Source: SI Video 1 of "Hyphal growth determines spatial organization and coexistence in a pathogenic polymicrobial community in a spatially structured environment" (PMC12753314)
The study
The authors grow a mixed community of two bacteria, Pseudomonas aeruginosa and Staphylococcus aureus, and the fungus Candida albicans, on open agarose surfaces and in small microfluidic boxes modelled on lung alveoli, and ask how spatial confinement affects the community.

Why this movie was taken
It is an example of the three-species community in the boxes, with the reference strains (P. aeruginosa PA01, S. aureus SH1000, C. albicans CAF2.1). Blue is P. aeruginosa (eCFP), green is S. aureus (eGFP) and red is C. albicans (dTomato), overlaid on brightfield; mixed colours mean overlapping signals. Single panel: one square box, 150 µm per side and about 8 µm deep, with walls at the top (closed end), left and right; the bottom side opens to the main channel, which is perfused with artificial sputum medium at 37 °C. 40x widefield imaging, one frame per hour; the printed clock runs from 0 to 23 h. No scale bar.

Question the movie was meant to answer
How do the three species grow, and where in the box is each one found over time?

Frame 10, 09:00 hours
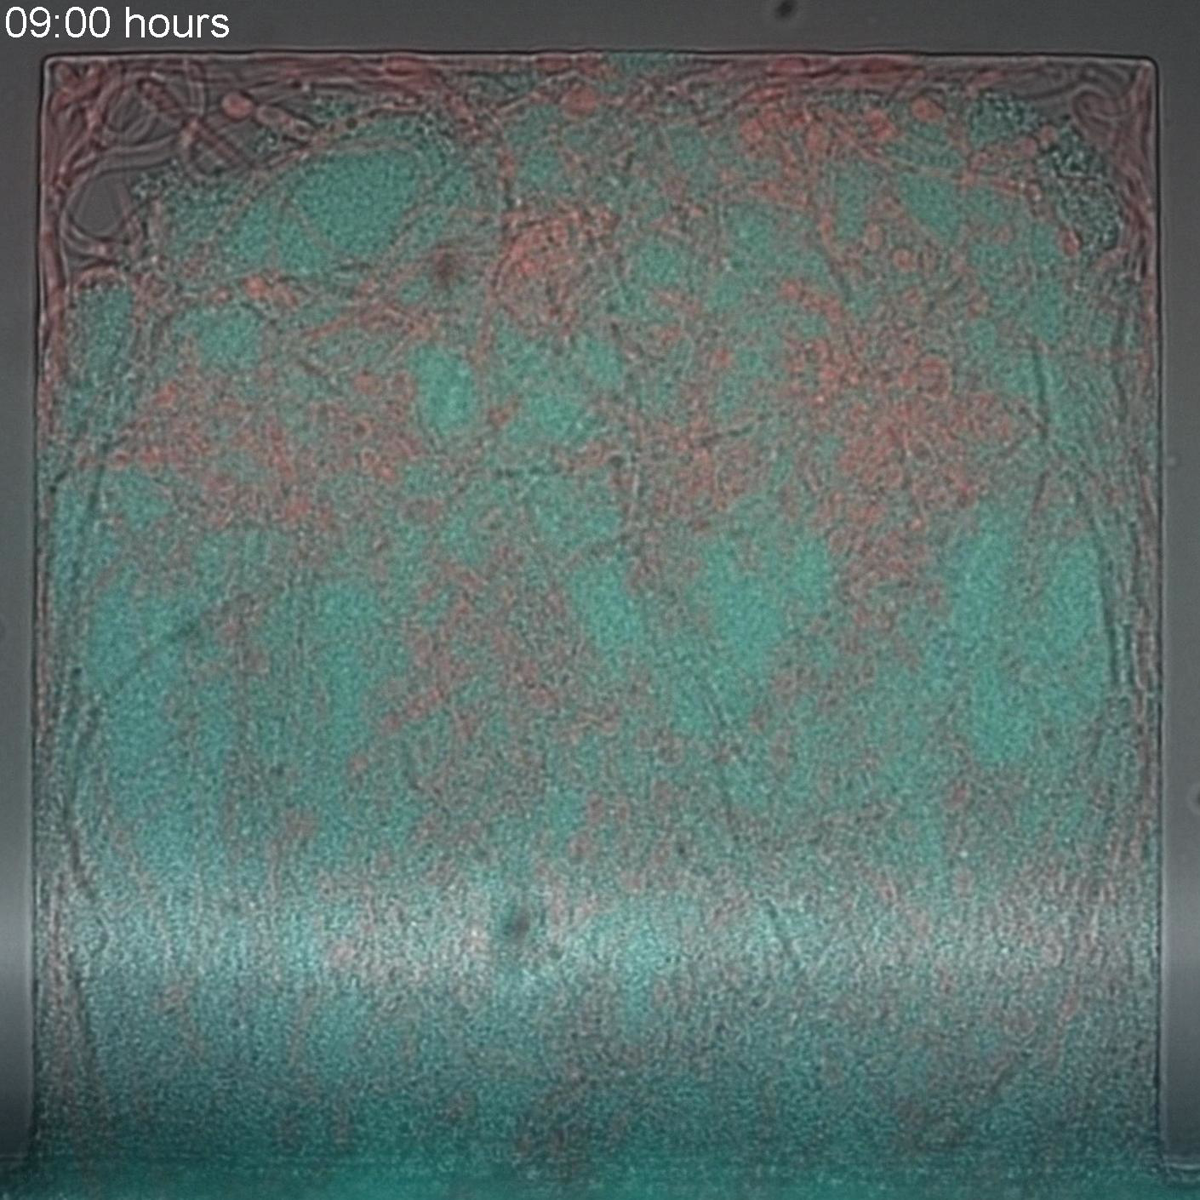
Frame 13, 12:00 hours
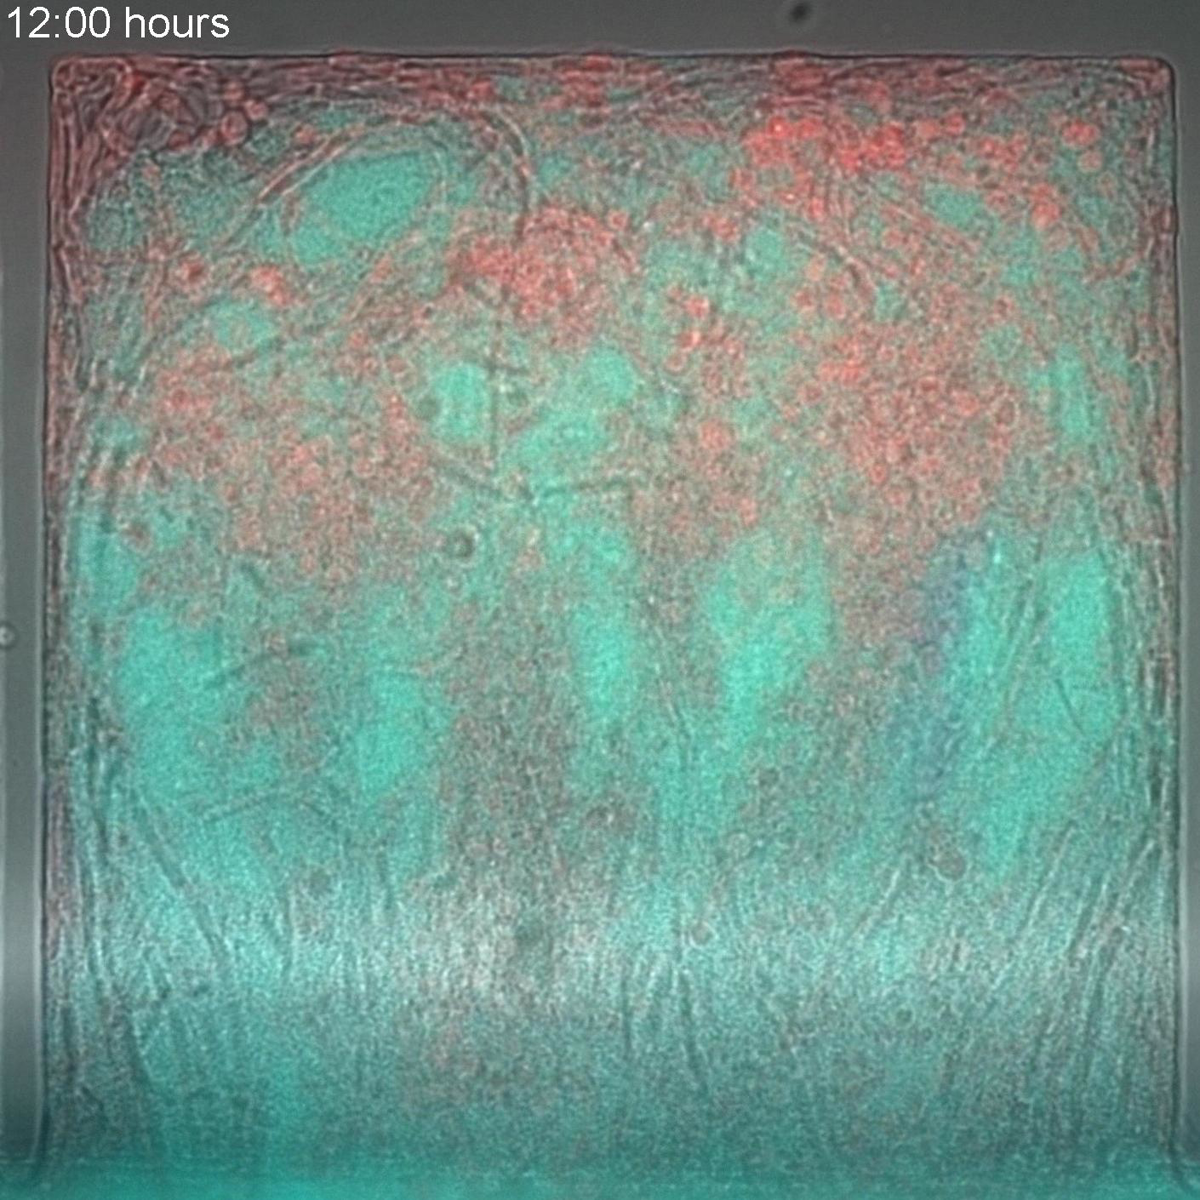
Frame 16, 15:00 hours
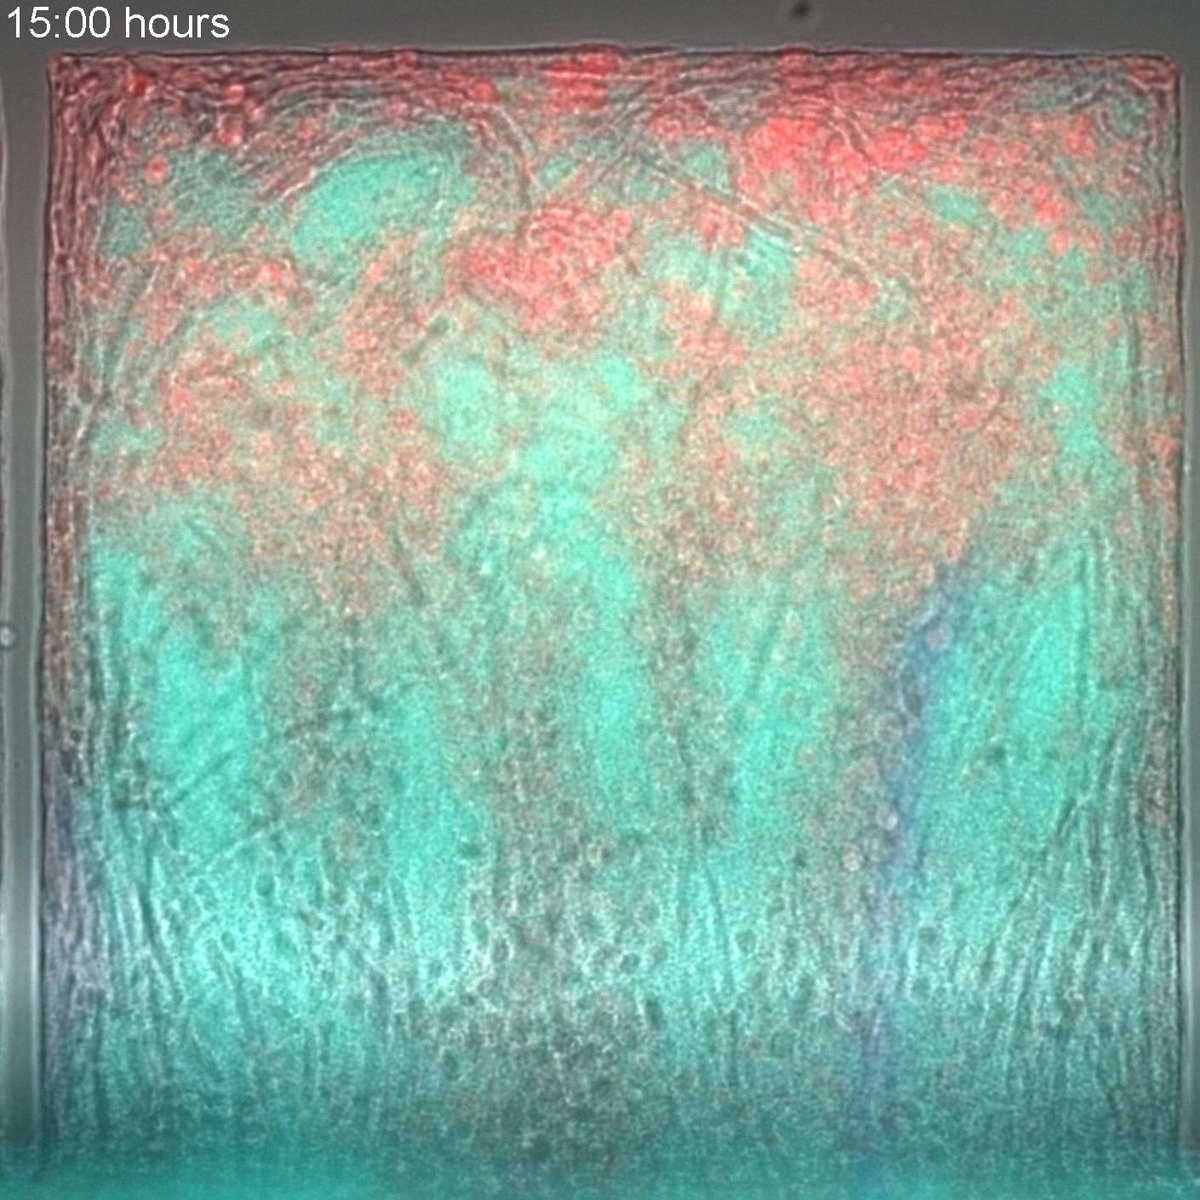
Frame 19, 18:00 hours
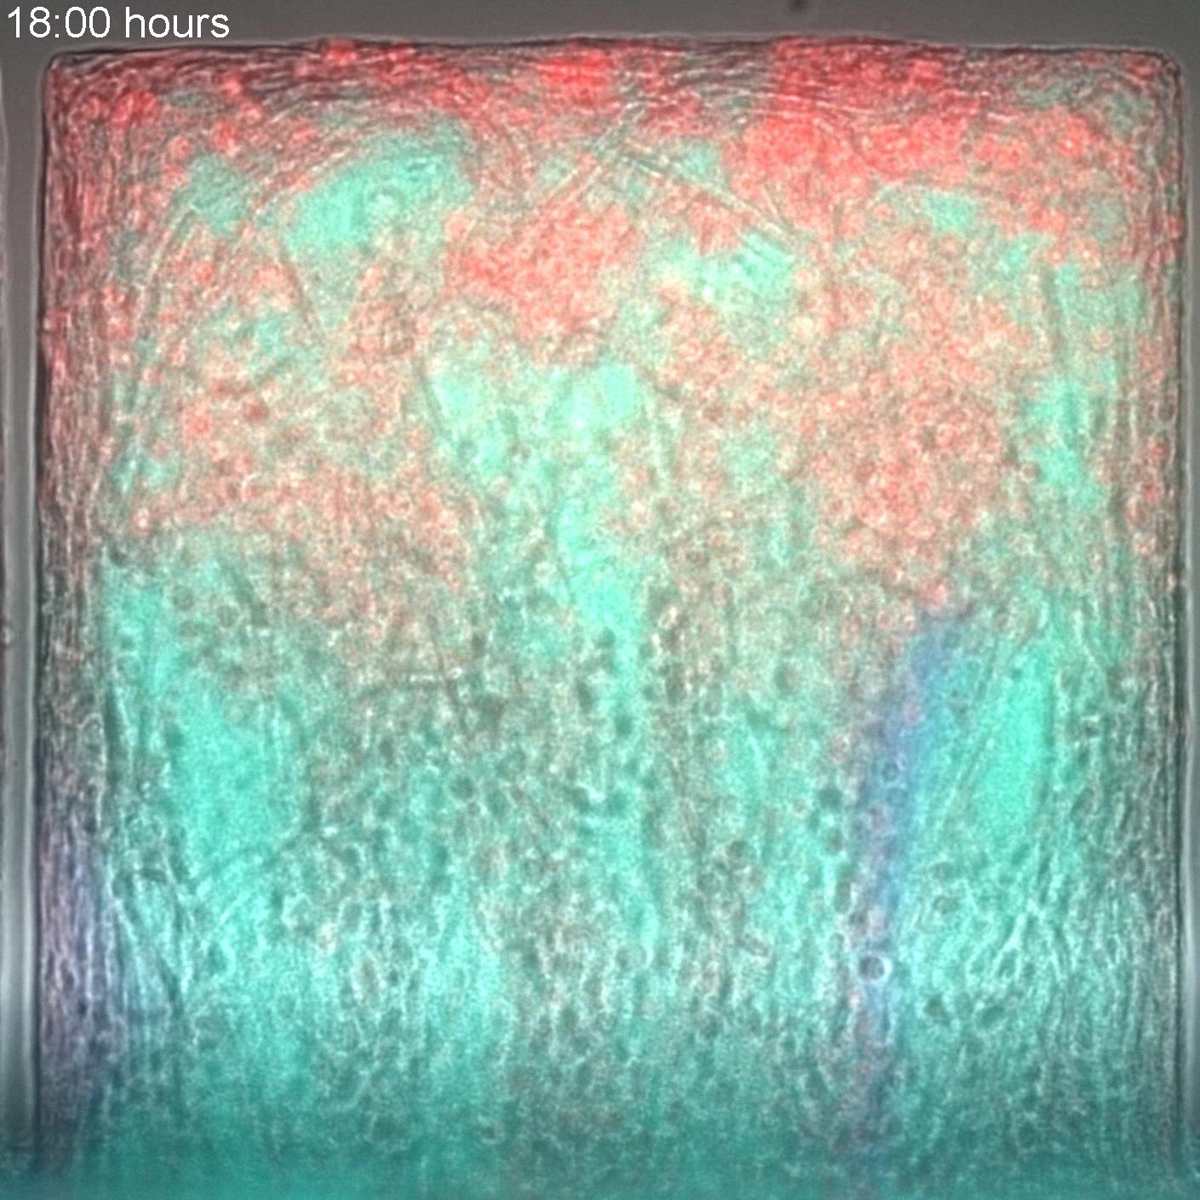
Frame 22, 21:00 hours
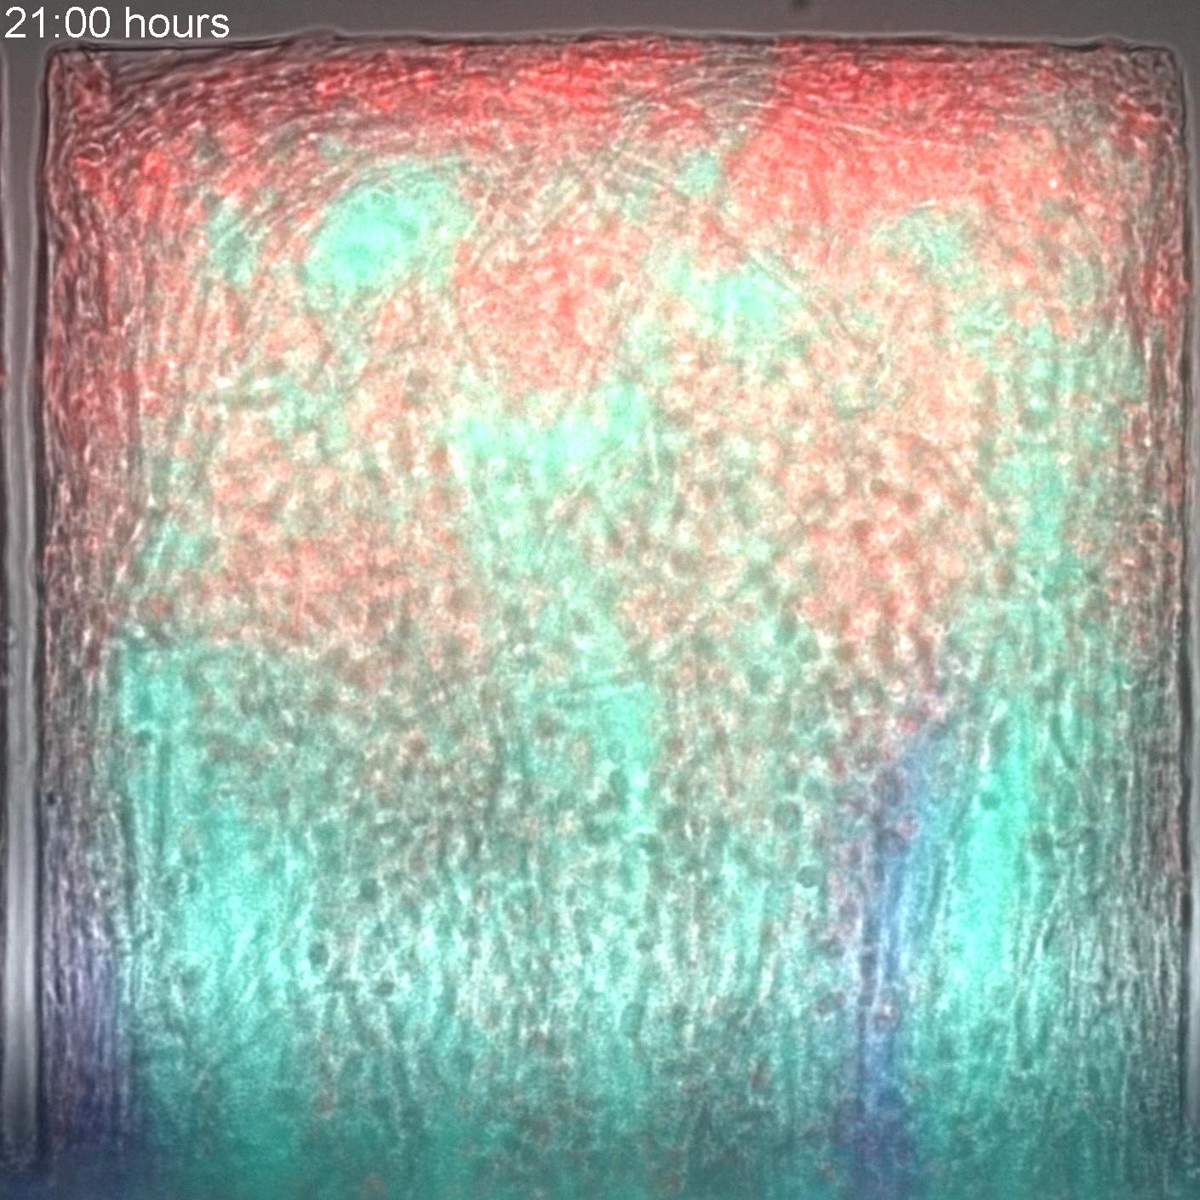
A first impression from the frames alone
A packed but static deep zone starts to flow only after about 17 h, as if it must first yield. Frames and earlier measurements: the deep half moves under 1 µm/h at 9-17 h, although fungal patches there thicken and round cells multiply. From about 17 h the whole pattern slides outward and the steepest velocity gradient lies in the Candida layer at the closed end. Steady growth in a closed channel should give continuous outflow. Inference: early deep growth may be absorbed by filling the depth, compressing bacteria or bulging the walls and roof. Flow would then begin once pressure exceeds the friction and entanglement of the hyphal mat. A late rise in deep Candida growth, for example after the outer biomass changes, is the simpler alternative.

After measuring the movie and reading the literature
Outward flow creeps into a packed microbe box
In one dead-end box packed with bacteria and fungus, outward flow was present near the middle by about 8 hours and reached the closed end only by 16 to 19 hours, after the deep material had brightened and the side walls had bowed outward.

What is missing comes first: box height, pressure and growth per cell cannot be read from these files, and the yeast-locked control could not be measured. The cause below is therefore inference.

The first reader saw a packed but static deep half that begins to flow at about 17 h, as if yielding. I measured motion in this one box against a dust speck outside it and checked the method on a synthetic warp.

The quiet zone is real but smaller than stated. From 10 to 16 h the inner 32 µm moves at no more than about 0.35 µm/h. At 72 µm depth the community already flows out at 1.1-2.0 µm/h from 8 h. Sustained flow above 0.5 µm/h starts at 8 h at 72 µm, 12 h at 56, 13 h at 48, 16 h at 16-40 and 19 h at 8 µm. The registration-free difference between 40 and 8 µm rises gradually until 20 h, then is erratic. A shared step at 16 h may be real or speck error. The steepest gradient lies in the outer box until about 18 h and clearly at the closed end only in the last hour.

Early deep growth partly fills open corners. Side walls bow outward from 8-9 h, about 2 µm each, without recoil when flow starts. Deep red brightens strongly while the material is still; that accumulation falls as export rises, with no burst at 16-20 h. This weakens the late-growth alternative. It does not prove storage: accumulation falls by about 30 %/h and export gains only about 4 %/h, the slow-down occurs at all depths, and 2.5 % widening is too little room. Bowed walls beside a still zone also leave a depth-graded yield possible.

Other movies are mixed. The slow deep phase recurs in 1 of 4 opened (SI Video 5). SI Videos 2 and 6 flow deep soon after filling, and SI Video 8 is not measurable. So 2 of 4 hyphal boxes show it, and hyphae alone do not impose the delay.

In what I read, the paper plots species location, not flow or wall strain. Fig. 3 was not opened. The supplement reports growth arrest in larger boxes and warns that after 18-20 h channel biomass can take box contents away; a corner pocket from frame 20 fits that, so the late slide may be partly pulled.

Verdict: a real, graded onset of flow in this box. A single late yield is not supported; storage giving way to export is the favoured but untested cause.

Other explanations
1. Yield or friction threshold (about 15 %). For: walls beside the static deep zone are already bowed 5-9 px by 13-15 h, so stress may be held without flow; a shared speed step near 16 h. Against: graded onset, mid-depth flow from 8 h, no recoil, no delay in SI Videos 2 and 6. Stress not measured, so a depth-graded yield is not excluded.
2. Nutrient-limited deep growth (about 20 % as main cause). For: convex velocity profile; closed-end growth stops in 500 µm boxes. Against: deep red rises fastest while the zone is still; does not alone give late deep acceleration.
3. Late rise in deep Candida growth (about 10 %). For: wall-layer gradient steepens from 19 h; red budget rises after 20 h. Against: no rise at 16-20 h; after 20 h saturation confounds it.
4. Pull or peeling by main-channel biomass (about 5 % for onset, higher after 18 h). For: SI Fig. 3 says channel growth after 18-20 h can take box contents away; a cell-poor pocket opens in the upper left corner from frame 20; 20-21 h speed spike. Against: motion at 40-48 µm starts at 13-16 h; walls stay bowed.
5. Drift or focus: cannot produce the velocity differences, may add 0.2-0.4 µm/h at 16 h.

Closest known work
PMC12753314 (source paper; the only paper opened): same boxes, growth-driven displacement and closed-end slowing in larger boxes. Left as new: the depth-graded onset of flow and the side-wall bowing. Search abstracts only, not opened: PMC11809470 (growth-induced pressure in confined budding yeast inhibits growth and raises dry mass; single species, no outflow onset in the abstract), PMC4371639 (C. albicans hyphae reorient on contact and invade silicones; no packed flow), PMC11226658 (jamming of synthetic cell-mimics, no growth). Self-driven jamming of growing yeast in microfluidic chambers is recalled from memory; the search did not return it, so that comparison is untested and is probably the nearest known kind.

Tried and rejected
Registration on the top wall strip: the wall deforms and jitter reaches about 17 px; replaced by the speck. Brightfield correlation failed outside the deep zone before about 13 h, and the first search radius capped speeds at 5.4 µm/h; widened in a check. First run on other movies returned nothing; rerun at half resolution with top-wall registration, capped near 9.7 µm/h in SI Video 2. Wall tracking in other movies unstable once packed. SI Video 8 speeds unusable. The red budget as proof of storage: rejected as proof, since accumulation falls far more than export rises.

